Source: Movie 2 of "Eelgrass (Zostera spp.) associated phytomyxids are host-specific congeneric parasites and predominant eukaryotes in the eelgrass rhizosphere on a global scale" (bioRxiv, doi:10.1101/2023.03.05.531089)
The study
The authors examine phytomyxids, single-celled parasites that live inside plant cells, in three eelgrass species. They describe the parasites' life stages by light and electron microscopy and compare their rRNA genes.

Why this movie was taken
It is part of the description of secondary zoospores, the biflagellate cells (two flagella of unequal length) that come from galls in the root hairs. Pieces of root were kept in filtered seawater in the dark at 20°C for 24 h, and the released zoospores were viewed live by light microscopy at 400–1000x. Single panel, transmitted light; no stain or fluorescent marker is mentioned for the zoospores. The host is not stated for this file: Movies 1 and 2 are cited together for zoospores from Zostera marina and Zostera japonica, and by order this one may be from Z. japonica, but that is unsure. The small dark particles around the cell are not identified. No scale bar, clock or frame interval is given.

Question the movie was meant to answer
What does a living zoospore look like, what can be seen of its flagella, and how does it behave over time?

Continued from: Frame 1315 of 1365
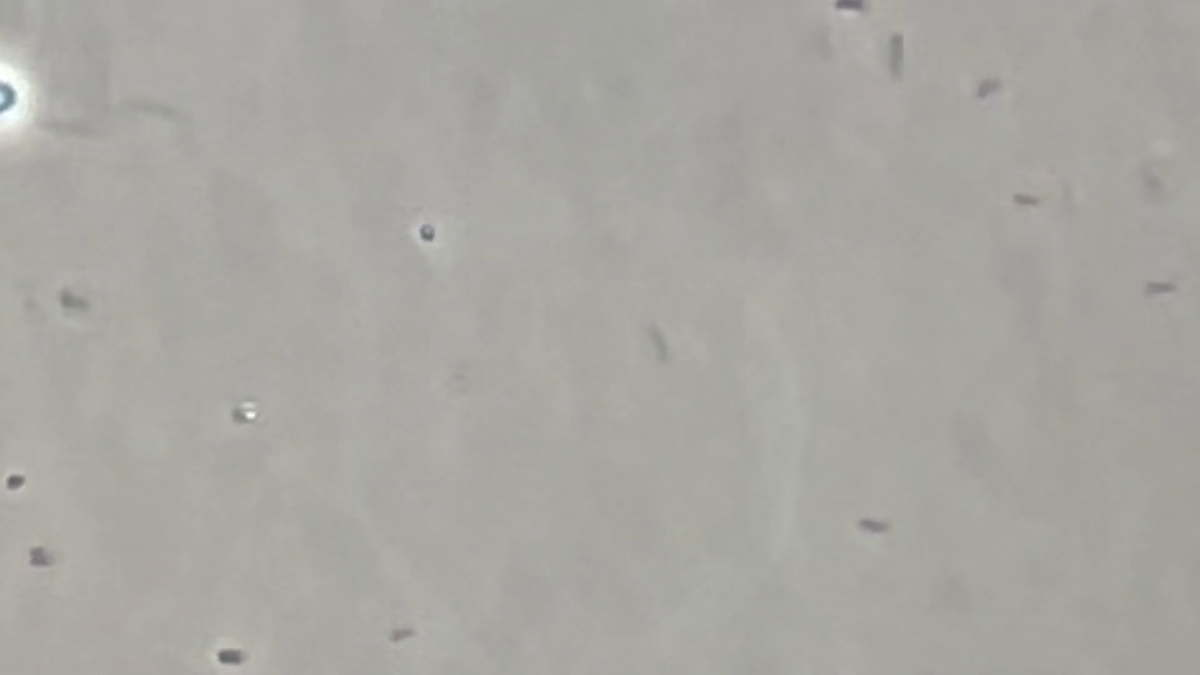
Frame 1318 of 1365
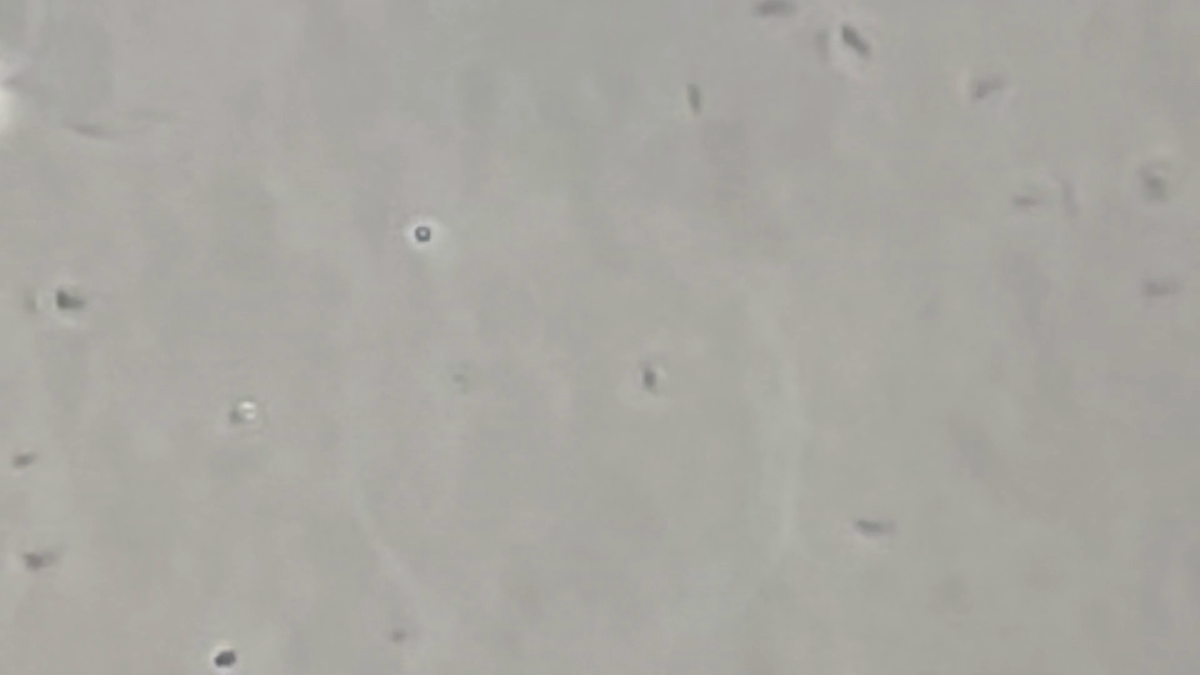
The zoospore is finishing its run out of view. Its body slips past the edge until only part of the halo remains, a shift of perhaps half a body length in three frames, while the nearby particles hold their places. This is continued propulsion, though its heading can no longer be followed.

The long flagellum still trails into the field, and its distal arch flattens into a fainter, almost straight streak that withdraws less than the body does. The distal bend is probably relaxing or running off the tip, letting the shaft lengthen behind the advancing cell. This again pairs advance with unbending, but tilt out of focus could also flatten and fade the shaft, and three frames cannot separate these.

A dark mark appears beside the halo. It could be a bacterium, and with the body hidden nothing ties it to the short flagellum, which remains unresolved.

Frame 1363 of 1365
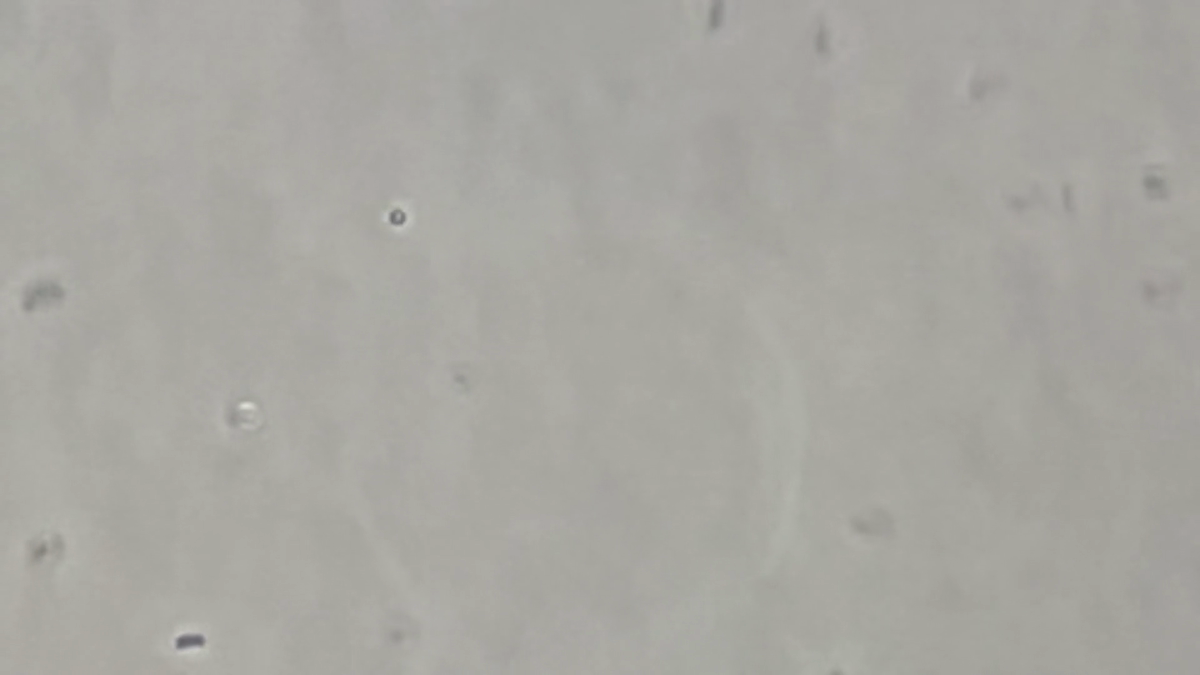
The zoospore completes its departure by swimming, and does not return before the movie nears its end. Its body is gone within about three frames, leaving only the distal part of the long flagellum, which shifts sideways and curves again near its tip; soon after, that too is withdrawn. The renewed curve suggests that dynein-driven bending continued as the cell left, so the flattening I described last was a passing phase of the beat or a tilt, not a lasting relaxation. Most of the small rods and round particles keep their places or only jiggle, while a few rods swim through, so flow did not carry the cell away.

The dark mark beside the halo is no longer there once the cell has left. A similar dark rod lies clear of the flagellum and farther into the field at that moment, so the mark was probably a swimming bacterium, though the two cannot be linked for certain. The short flagellum thus remains unresolved, and no attachment or encystment was seen.

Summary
A phytomyxid zoospore must reach a new host by swimming. Here a wall-less-looking ovoid cell uses a long flagellum, nearly three body lengths long, joined at or near its narrower pole. Dynein-driven sliding in the axoneme probably makes the bends. No clock is given, so times are frame numbers. From frames 1 to about 856, the zoospore mostly turned in place: deep, one-sided hooks accompanied rapid swings of a quarter to well over half a turn, usually followed by a partial swing back as the hook opened. Rests separated these bursts, and there was little net travel. By frame 964 it began to move away, and by 982 it was swimming, broad pole first with the flagellum trailing. It nearly reversed by 1036, swam on through 1102, left view, and returned by 1141 after a turn we could not see. From 1144 to 1315 it made its longest run, ending about 14 body lengths away, with two course changes marked by strong flagellar bends; then it left for good. Fixed neighbouring particles argue against flow. During runs the flagellum carried shallower, often opposite bends, so one flagellum probably both steers and pushes. Neither attachment nor encystment was seen.

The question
The movie answers this partly. It clearly shows a smooth, ovoid zoospore whose outline varies, probably because it rolls or changes focus (frames 1, 514, 1102). It clearly shows one long flagellum at or near the narrower pole (856, 1036, 1102), trailing during swimming. It also shows the behaviour over time: pivoting and resting (1–856), then runs broken by course changes (964–1363). The short flagellum was never identified; candidate specks were left behind, lost from view or otherwise unsupported. The movie therefore cannot confirm two unequal flagella. In the companion movie of another zoospore (Movie 1), a thin short process, probably the short flagellum, shows beside the long one's base after refocusing, so failure to see it here is weak evidence that it is absent. Beat frequency, a complete waveform and absolute speed also remain unknown, without a time or length scale.

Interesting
1. The zoospore switches from long pivoting in place to sustained runs. This could be a change of motor state, release from a weak surface hold, or a response to light or oxygen under the microscope. The switch is clear in this one cell; its cause is a guess. Tracking many zoospores, away from and near glass, under varied illumination would test it.

2. Turnarounds coincide with deep hooks of the long flagellum, while runs show shallower bends. Flagellar asymmetry may therefore control steering. In a related phytomyxid, Spongospora subterranea, calcium antagonists alter zoospore swimming paths (PMC8921600), but whether calcium sets the hooks is speculative. The link between hooks and turns is fairly well supported. High-speed imaging of single flagella with altered external calcium or calcium-channel blockers would test the calcium role.

3. The zoospore travels broad pole first with no visible short flagellum. The long flagellum may supply most thrust, or the short one may beat unseen in the halo, perhaps at the same trailing pole, as the companion movie suggests. I have low confidence in choosing between these. High-speed darkfield imaging, tubulin labelling of fixed cells, and particle tracking around live cells could show the short flagellum and its contribution.

